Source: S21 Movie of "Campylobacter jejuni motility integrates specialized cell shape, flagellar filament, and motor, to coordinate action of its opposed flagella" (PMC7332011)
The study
C. jejuni has one flagellum at each pole. The authors fluorescently label the flagellar filaments and cell bodies of live bacteria and film them at high speed, to ask how two opposed flagella work together in media of different viscosity and in different mutants.

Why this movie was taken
It shows a ΔcheY mutant (in the flaA S397C background), in which the flagellar motors are expected to be locked in counter-clockwise rotation, swimming in Mueller-Hinton broth with no methylcellulose (low viscosity). Green: flagellar filaments, DyLight 488 maleimide on the cysteine of FlaA, the major flagellin; the cell-proximal part of the filament, made of FlaB, is not labelled. Red: cell bodies, membrane dye FM 4-64. One merged two-colour panel, no printed clock or scale bar. Field 15.6 × 19.5 µm (about 65 nm per pixel), 2 s in total. Swimming was generally recorded at 400 frames/s (2.5 ms); the file has 800 frames but only about 400 distinct ones, so the true interval is unsure.

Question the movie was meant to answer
When the motors cannot switch direction, how are the flagella arranged relative to the cell body in low-viscosity broth, and how do the cells move?

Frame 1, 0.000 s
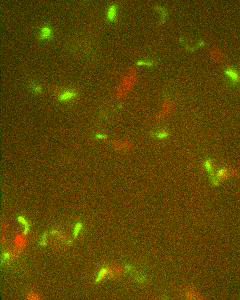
Each *C. jejuni* cell is a short helical rod driven by a helical flagellum at each pole. Two outward-pointing filaments turning counter-clockwise would push the poles against each other. In swimming cells, the leading filament is known to wrap back around the body so that both thrust the same way, and reversals swap which one is wrapped [PMC12445086]; in thin broth the authors report this for only about half of wild-type cells. Phosphorylated CheY normally triggers the motor's switch to clockwise. Without CheY, the motors should stay counter-clockwise, so the movie tests whether cells can still wrap a filament in thin broth or are left in a tug-of-war.

At this instant both arrangements seem possible. At the lower left edge, a membrane-stained body lies between FlaA-labelled filaments at its two ends, as expected of two extended flagella. In the cell near the bottom, one filament lies beyond the body but the other overlaps its opposite half; their centres are only about 2 µm apart. Near the right edge and at upper left, filament signal also overlaps a faint body, which could be wrapping or just superposition. Gaps between some filaments and bodies fit the unlabelled FlaB segment next to the pole. Many filaments have no visible body; they may belong to weakly stained or out-of-focus cells, or have broken off. One frame cannot show rotation or swimming, so whether opposed filaments stall these cells remains open.

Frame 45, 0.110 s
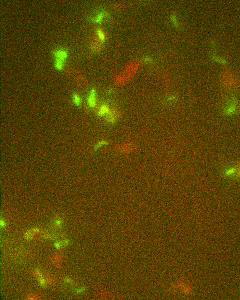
Locking the motors counter-clockwise has not stalled every cell. Left of the central cell, two cells move obliquely toward it one behind the other, by roughly 2.5 and 4 µm, or tens of µm/s if the nominal timing holds. The rear, faster one carries FlaA filament well beyond both poles, with filament centres about 3.2 µm apart, so its opposed flagella probably push unequally and the stronger one wins. The one ahead differs: its leading filament overlaps the front half of its faint body, only about 2.2 µm from the trailing filament, so it may be partly folded or wrapped back. Neighbours move in other directions, so bulk flow alone cannot explain this.

The central cell barely advances, and its upper filament repeatedly changes outline, as expected of a rotating helix. The cell just below also stays nearly in place while its visible filament changes shape. Both fit balanced opposing thrust, though surface attachment could look similar.

The bottom cell moves about 4 µm with its leading filament lying along its body as a stripe or zigzag, and the right-edge cell leaves with one filament over its body and another close behind. Both overlaps travel with the cell, which favours partial wrapping over chance superposition.

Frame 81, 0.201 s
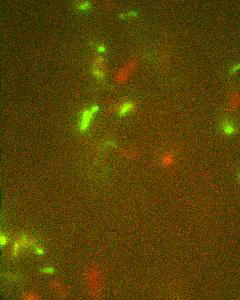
Locking the motors counter-clockwise still allows sustained swimming with unwrapped flagella. One of the two cells left of the central cell advances about 4 µm with a bright filament trailing, its body ahead and a second filament beyond the front pole. That front filament then blurs as the cell probably tilts out of focus. The cell at the right edge also keeps filament at both ends and moves more slowly, about 1.4 µm, perhaps because its opposing thrusts are closer to balance.

The cell above this swimmer is the better wrapping candidate. It moves about 2 µm with one filament behind and another lying over its body as a stripe whose tilt changes repeatedly, as a helix turning around the body would appear. Wrapping may therefore not strictly require CheY, though a folded-back or merely overlapping filament is possible.

The central cell still barely advances while its filament signal shifts and its body looks alternately one- and two-lobed, possibly a helical body counter-rotating against its flagella.

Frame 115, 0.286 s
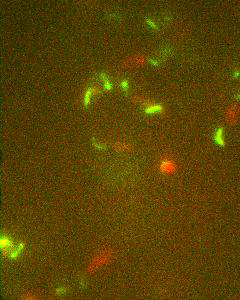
One ΔcheY cell appears to keep its leading flagellum wrapped through a turn. The cell above the swimmer at upper left advances roughly 1.5 µm and bends sideways, with one FlaA filament trailing and the other over its faint body. The centres of the two filaments stay only about 1.3 µm apart, and stained body shows on both sides of the overlapping filament, so the wrapping candidate holds up; brief views of bare body between the filaments probably come from the helix turning.

The swimmer below it advances roughly 1.7 µm and swings its long axis by several tens of degrees. Its leading filament overlaps the front part of its body, about 2.1 µm from the trailing filament, so it is neither clearly extended nor fully wrapped. The cell at the right edge, filaments at both ends, moves only about 1 µm, suggesting unequal but largely opposed thrust.

These cells and the bottom body all pivot in the same sense. Probably, near the coverslip, flagella and body roll in opposite directions and are pushed sideways in opposite directions; local flow could also contribute. The compact body near the centre stays nearly in place, probably tilted toward end-on.

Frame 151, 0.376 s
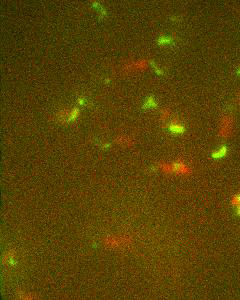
Two cells at upper left now swim apart at similar speeds with different flagellar arrangements. The upper one moves about 2 µm away, roughly 20 µm/s by nominal timing, one filament trailing and FlaA signal crossing its faint body as two spots, then as a tilted stripe. The two filament centres stay near 1.35 µm apart and the stained body extends beyond the overlapping filament on both sides, as expected of a helix wound around the body; a chance overlap would not keep pace with a moving cell.

The lower one advances about 2 µm toward the central cell. Bare body shows behind its leading filament, which overlaps the front part of the body, so this flagellum could be extended and foreshortened or wound only around the front.

The faint cells above and left of the central cell barely advance while their filaments change outline, probably rotating under nearly balanced thrust. The central body swings from end-on to lengthwise, with filament signal appearing over its middle. The bottom body turns markedly while the lower swimmer holds its heading, so the shared pivoting, and my near-surface explanation for it, now look less general.

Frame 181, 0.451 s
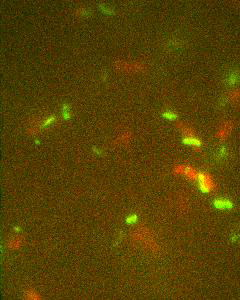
A second ΔcheY cell swims with its leading flagellum apparently wrapped in thin broth. It enters from the right edge and moves about 2 µm inward, roughly 30 µm/s by nominal timing, with FlaA-labelled filament against its stained body and a second filament trailing about 1.7 µm behind. The overlapping signal changes from a curved band to two spots to a tilted stripe while staying with the body, as expected of a turning helix and hard to explain by chance overlap. A motor locked counter-clockwise can therefore probably drive a filament whether it is wrapped or extended; CheY may affect changes between these states.

The upper-left cell also keeps filament over its body with the other trailing. The swimmer above and left of the new cell advances about 1.3 µm with filament overlapping only the front of its faint body. The bright central body shifts less than 1 µm with filament signal over it and intermittently at its rear pole, so its slow movement may not reflect a simple tug-of-war, as I suggested earlier.

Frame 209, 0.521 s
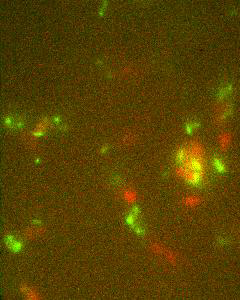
Two of the most informative cells now run into or over each other, so part of the wrapping evidence is lost. The cell that entered from the right keeps a changing filament band along its body at first, but slows. The swimmer above it moves about 1.5 µm and turns, laying its leading filament and then its body across this cell. From then on the overlap cannot be assigned to one flagellum and is not evidence for wrapping.

Below and left of this pair, a compact body travels upward about 2.5 µm, near 35 µm/s by nominal timing, with one filament behind and a fainter one ahead that dims as it probably tilts out of focus. Unwrapped, opposed flagella can thus leave fast net motion.

The wrapping case at upper left strengthens: while this cell slows to below 10 µm/s, filament signal across its body changes from stripe to arch to zigzag, fitting a wound, turning helix, and stays about 1.35 µm from the trailing filament. Even an apparently wrapped arrangement therefore does not guarantee rapid progress.

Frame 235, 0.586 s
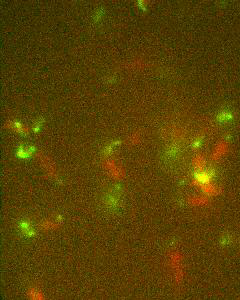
Wrapped-looking and unwrapped ΔcheY cells swim at similar speeds side by side, so neither arrangement sets speed on its own. At upper left two cells cross and separate. The long-standing wrapping candidate moves about 1.7 µm toward the left edge (roughly 25-30 µm/s by nominal timing) with one filament trailing. Once clear of its neighbour, it carries FlaA signal across its body as an arch, then a hook, then a zigzag, so overlap with the other cell no longer explains the pattern. Its neighbour advances nearly 2 µm the opposite way, its body between a bright rear filament and a small front one.

The compact swimmer near the centre covers about 2 µm as its body turns lengthwise. Its front filament stays ahead of the pole, then merges with signal from a nearly stationary cell; its rear filament flips between hook and arch, consistent with rotation.

In the right-hand cluster, one cell withdraws and blurs. A filament still crosses the middle of the remaining bodies, but its owner is unclear, so this is not good evidence for wrapping.

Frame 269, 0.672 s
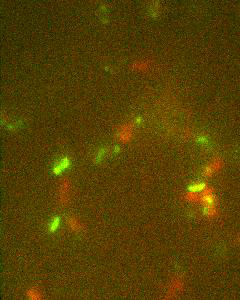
Unwrapped cells keep making fast net progress, and the asymmetry between their two flagella may explain how. The compact swimmer near the centre advances about 2.5 µm, near 30 µm/s by nominal timing, while turning. Its front filament moves clear of the neighbour it overlapped and stays ahead of the pole, changing from a spot to an arch and back, so this flagellum is extended, not wound around the body.

The two swimmers on the left travel about 2.2 and 1.7 µm. Each trails a large, bright FlaA filament that flips between spot, hook and bar, consistent with rotation, while only a small, intermittent spot lies ahead of the body. The leading filaments may be shorter and push back less, although defocus or a largely unlabelled FlaB segment could make them look small.

The upper-left wrapping candidate keeps a changing filament across its body until it leaves at the edge. In the right-hand cluster, the overlapping signal separates into two filaments, but ownership and wrapping there stay unresolved.

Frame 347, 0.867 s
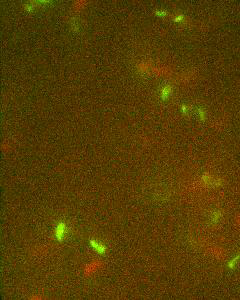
The two left-hand swimmers keep going with unwrapped flagella, but both steer in curves of the same sense. The upper one covers about 4 µm (near 20 µm/s by nominal timing) and turns by roughly 50°. Its lower neighbour swings through more than 90° over a similar path. The compact central swimmer also turns in this sense before its signal merges with its neighbours'. This revives the near-surface explanation I had downgraded: two outward-pointing filaments rolling oppositely at the coverslip would turn the cell steadily. Chance or flow is still possible.

When the two left-hand cells pass, their bright trailing filaments briefly join into one band, then separate, so they do not stay bundled. Small filament spots then lie ahead of both bodies, supporting unequal opposed flagella.

The right-hand cluster disperses. One body there drifts slowly, about 1.4 µm, and emerges between two filaments, so at least this cell is extended. Which flagellum lay across the cluster still cannot be assigned. At upper right a cell near the top edge keeps filament over its faint body with another about 1.4 µm behind, the spacing expected if its leading flagellum is wrapped.

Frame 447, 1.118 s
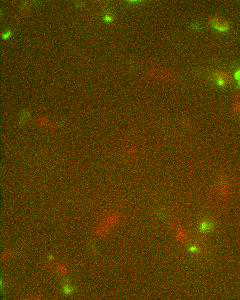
Two opposed, unwrapped flagella give ΔcheY cells anything from near-stall to fast swimming. The long body at upper centre, with filament intermittently visible beyond both poles, shifts less than 0.5 µm after it comes into focus, as expected of balanced thrust. The lower-right cell, also between two filaments, creeps about 1.5 µm (roughly 7 µm/s by nominal timing). A cell entering from the left, with a larger filament behind and only a small one ahead, advances faster, again suggesting unequal flagella.

The lower of the two left-hand swimmers keeps curving, now heading back up-field. A long body rising past it covers over 4 µm and bends the same way, with only faint filament behind. This supports near-surface steering, although the lower-right cell nearly holds its course.

The upper-right cell becomes a good wrapping candidate: it travels about 2.7 µm with one filament trailing and another changing from spot to hook to arc along its body. A folded-back filament could look similar.

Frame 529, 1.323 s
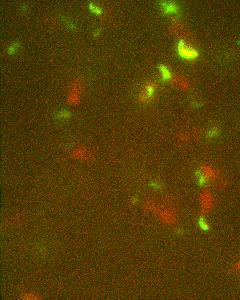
ΔcheY cells with extended and with apparently wrapped flagella keep swimming, and many keep steering the same way. The long body curves across more than 3 µm (about 17 µm/s by nominal timing), then overlaps the slow lower-right cell, whose filaments still extend beyond both poles. The left and lower-left swimmers and one entering from the top bend in the same sense, supporting near-surface steering.

At upper right two cells pass in opposite directions. The wrapping candidate I described there carries on outward and leaves at the edge, still with one filament over its body and one trailing. The other came in from the right edge and advances over 4 µm toward the centre, bending the opposite way, so the steering rule is not universal. One bright filament overlaps its faint body and another trails. Part way along it crosses the slow long body at upper centre, which briefly makes a body seem to lie between its filaments; beyond this body, the leading filament again lies over its own faint body.

The top cell travels about 4 µm with a large, bright filament ahead of its body and a blurrier one behind. Apparent filament size therefore does not reliably predict which flagellum leads, perhaps because focus affects it.

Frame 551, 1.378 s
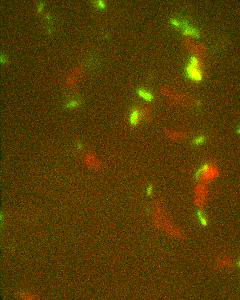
The cell that came in from the right now clears the long body, and its leading flagellum looks wrapped. Its two bright FlaA filaments move together by about 1.7 µm (near 30 µm/s by nominal timing), their centres only about 1.5 µm apart, half the spacing of cells with two extended flagella. The short faint body lies under the leading filament, which alternates between a compact bar and a longer band with body showing through. The long body beside it moves only about 0.9 µm, so the rear filament, though it sometimes touches that body, belongs to the faster cell.

The cell that entered from the top advances about 1.3 µm with its largest filament still leading, changing among hook, C and cup shapes as a rotating helix would. Its filaments lie about 3 µm apart with bare body between, so both are extended; the overlap with the front pole is probably spill-over from a very bright filament.

At lower right, the slow cell shifts only about 0.4 µm while its filaments keep changing outline, so its motors are probably turning under nearly balanced thrust, although neighbour contact could also hinder it.

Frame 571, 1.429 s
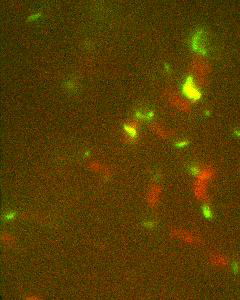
The centre-left swimmer keeps one FlaA filament against its body while it moves, as a wrapped flagellum would. It advances about 1.1 µm (roughly 20 µm/s by nominal timing) with its other filament trailing about 1.5 µm behind. The overlapping filament changes from spot to bar to two spots to tilted stripe, and similar shapes return every two to three images, fitting a helix turning around the body. A short leading filament seen partly end-on could also overlap the body, but is unlikely to hold this spacing as the cell moves.

The cell that entered from the top is better evidence for the unwrapped state. Its body stays mostly between two filaments as it advances about 1.4 µm, its large leading filament changing from C to filled disc to cup, consistent with rotation.

At lower centre, an apparently single long body separates into two cells heading apart, too fast for division, so they were probably crossing. The upward-moving one has filament beyond both poles. The slow lower-right cell barely shifts while its filaments still flicker, again fitting nearly balanced thrust or contact with its neighbour.

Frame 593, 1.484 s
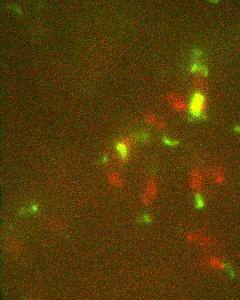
A FlaA filament now seems to stay with a moving body for long enough to strengthen the wrapping case. The centre-left candidate advances about 1.4 µm (roughly 25 µm/s by nominal timing) with its other filament trailing. The filament over its body switches repeatedly between a tilted stripe and two spots, as a turning helix wound around the body would, and no bare body opens between the two filaments. A short, folded leading filament still cannot be excluded.

The cell that entered from the top remains unwrapped: its body stays between two filaments as it covers about 1 µm. Its leading filament blurs broadly, then sharpens, probably passing through focus as it nears a neighbouring body.

The lower-central cell, with filament intermittently visible beyond both poles, shifts only about 0.3 µm, consistent with nearly balanced thrust.

The slow lower-right cell's body signal now separates into two bodies, so its earlier shape included an overlapping neighbour. Contact therefore remains a plausible contributor to its slowness.

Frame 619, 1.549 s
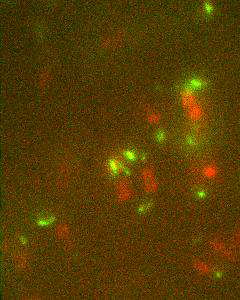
The wrapping case for the centre-left cell holds. As it advances about 1.2 µm (near 20 µm/s by nominal timing), its leading FlaA filament stays over the body, still about 1.5 µm from the trailing one. Rear body sometimes shows between the two, but averaged over time the body is centred close to the leading filament's own position, with stain on both sides of it. The momentary gaps therefore fit a helix seen at different phases of its turn better than a flagellum pointing ahead, although a nearby body complicates the view.

The cell that entered from the top keeps two opposed filaments as it advances about 1.3 µm. Its leading filament blurs, then it crosses a neighbouring body, so the final overlap is not wrapping evidence. The lower-central cell, filaments beyond both poles and about 3.2 µm apart, now creeps about 0.8 µm, so its earlier near-stall was temporary.

The two lower-right bodies move apart, the lower one trailing a filament. Contact had not permanently held them, but may have slowed them while they overlapped.

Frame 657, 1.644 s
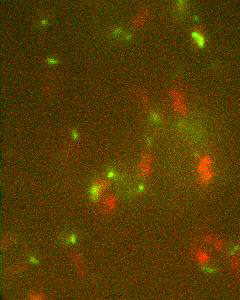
Extended and apparently wrapped cells both make net progress. The upper-middle cell advances about 2.3 µm (near 25 µm/s by nominal timing), with filament trailing and another intermittently ahead of its body. The lower-left swimmer covers a similar distance and turns by roughly 40°. Its bright trailing filament flips between bar, two spots and hook, consistent with rotation, while a small spot appears ahead only at times, again suggesting unequal flagella.

The centre-left cell advances about 2 µm with its leading filament still over its body, about 1.45 µm from the trailing one. Bare rear body shows at some moments and the filament returns over mid-body at others, as a wound helix turning would produce, though a crossing neighbour adds filament and body signal here.

The bright filament over the upper-right body slides across it and blurs beyond, supporting crossing rather than wrapping. The bright body below hardly translates but swings from end-on to lengthwise, probably under uneven thrust. The lower-central cell, with filament beyond both poles, speeds up slightly to about 10 µm/s, so the force balance is not fixed.

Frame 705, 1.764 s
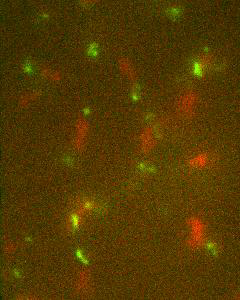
Cells with both flagella extended keep making net progress, and their thrust balance keeps changing. The lower-central cell shows this best: filaments stay beyond both poles, about 3.2 µm apart, changing between spot, bar and double spot as rotating helices would, while its body moves about 1.6 µm (roughly 13 µm/s by nominal timing), slightly faster than before. The body at left centre sharpens into focus between two filaments and advances only about 1 µm. The lower-left swimmer slows to near 10 µm/s, still trailing its bright filament, with a front spot appearing only briefly.

The centre-left cell remains the best wrapped example. Once its neighbour has passed, filament alternates between the front and the middle of its body as it advances about 2 µm, with stain sometimes visible on both sides, and the trailing filament stays about 1.4 µm away.

The upper-right cell moves nearly 2 µm with its large, bright filament over the front of a compact body; a small spot finally shows about 1.4 µm behind. This too could be a wrapped leading flagellum, though the signal is very bright and may spill over the body.

The bright right-hand body turns end-on, then crosswise, with little translation and no clear filament, so the cause of this reorientation stays unknown.

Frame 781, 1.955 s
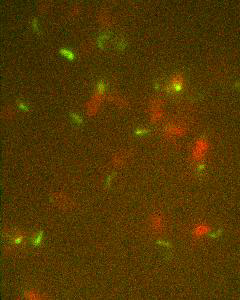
Extended and apparently wrapped ΔcheY cells still swim side by side. The left-centre body stays between two FlaA filaments as it rises about 2 µm (near 10 µm/s by nominal timing). The lower-left swimmer leaves faster, body first and bright filament trailing. The centre-left cell covers nearly 4 µm with one filament trailing and the other still over the front and middle of its body, their centres about 1.5 µm apart. Rear body appears bare at times, but the leading filament does not settle a body length ahead as an extended one would. A nearby body obscures the last part.

The upper-right cell has a similar geometry: its large leading filament lies over the front of its compact body, changing between bar, paired spots and stripe, with a small spot about 1.4 µm behind until that fades. Wrapping is plausible, but tilt toward end-on and the filament's brightness could exaggerate the overlap.

I previously found no clear filament on the bright right-hand body. Filament now appears briefly near both ends, then at its lower pole, as it swings from crosswise to lengthwise with under 1 µm of translation, so uneven flagellar thrust is a plausible cause.

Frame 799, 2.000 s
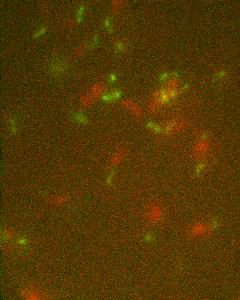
The ΔcheY cells end the movie still rotating and swimming with both arrangements present. At left centre, two overlapping bodies draw apart. The brighter FlaA filament follows the right-hand cell as it moves about 1.2 µm (near 27 µm/s by nominal timing), while a smaller one probably belongs to the front of the left-hand cell, whose other filament lies behind. Their earlier overlap was therefore probably crossing rather than wrapping.

In the upper-right cell, the leading filament advances about 1 µm, staying against its own compact body until it also overlaps a neighbour's. From there ownership is unclear, so these last images neither confirm nor exclude wrapping.

The bright right-hand body barely moves and ends with filament at both poles, the lower one changing shape, consistent with rotation under nearly balanced thrust. The cell leaving at the lower left is the one I followed from centre left: it travels about 1.1 µm, still with one filament over its body and one trailing. Locked motors thus allow near-stall with opposed flagella and steady swimming with one apparently wrapped.

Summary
C. jejuni* swims with a helical flagellum at each pole. In swimming cells the leading filament is known to wrap back around the body so that both flagella thrust the same way [PMC12445086]. Without CheY the motors should stay counter-clockwise, so two extended flagella should push against each other. Here both arrangements occur. In one group, FlaA filament lies beyond both poles, with filament centres about 2.9-3.2 µm apart and bare body between. In another, one filament trails and the other lies over the body, only about 1.3-1.7 µm away: at upper left (0.10-0.60 s), at right (0.41-0.47 s), at upper right (0.83-1.17 s) and in a cell crossing from the right edge to the lower left (1.12-2.00 s). A few cells are intermediate (about 2.1 µm) or too crowded to judge. Filament outlines change continually, consistent with rotation. Both groups swim, roughly 10-35 µm/s by nominal timing. Extended cells range down to near-stall: about 7 µm/s at lower right (1.118 s), and little translation in the bright right-hand body at the end.

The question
In low-viscosity broth, ΔcheY cells are mixed: many hold both flagella away from the body, while several swim with the leading filament apparently wrapped and the other trailing. The spacing stays constant for up to about 0.9 s in a moving cell, which argues against chance overlap. Wrapping therefore probably does not need a motor switch, and opposed extended flagella still allow net movement, presumably because their thrusts are unequal. I saw no clear change between the two states. The authors report about half of wild-type cells wrapped in the same broth, so the mutant's mixture is not obviously unusual, but too few cells are resolved here for a fraction. Rotation direction cannot be read, the image is a projection, and faint bodies and defocus hide arrangements. Speeds depend on the uncertain interval.

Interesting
1. The wrapped-looking and extended arrangements each persist, with no interchange seen. If wrapping is set when a flagellum starts turning or grows, switching may mainly redistribute it. Confidence is moderate; longer tracks of single mutant cells, with FlaB also labelled, would test this. In *Helicobacter suis*, cells with one bundle wrapped swim faster than those with both extended [PMC6158295]; here the speeds overlap (about 10-35 µm/s wrapped, near 0 to 35 µm/s extended).

2. Thrust balance may vary within a cell. The lower-central cell, filaments beyond both poles, went from near-stall (1.484 s) to about 13 µm/s (1.764 s). Motor torque, filament shape or surface drag could change without switching. Confidence is moderate; filament rotation rates and lengths could be measured in isolated cells, away from surfaces.

3. Many swimmers, wrapped-looking and extended, curved in the same sense (0.286, 0.867-1.323 s). Rolling of flagella and body near glass could steer them. Confidence is low to moderate, because one upper-right cell bent the other way and flow is possible. Tracking at known heights, near the top and bottom surfaces, should reverse the apparent curvature if the glass causes it.

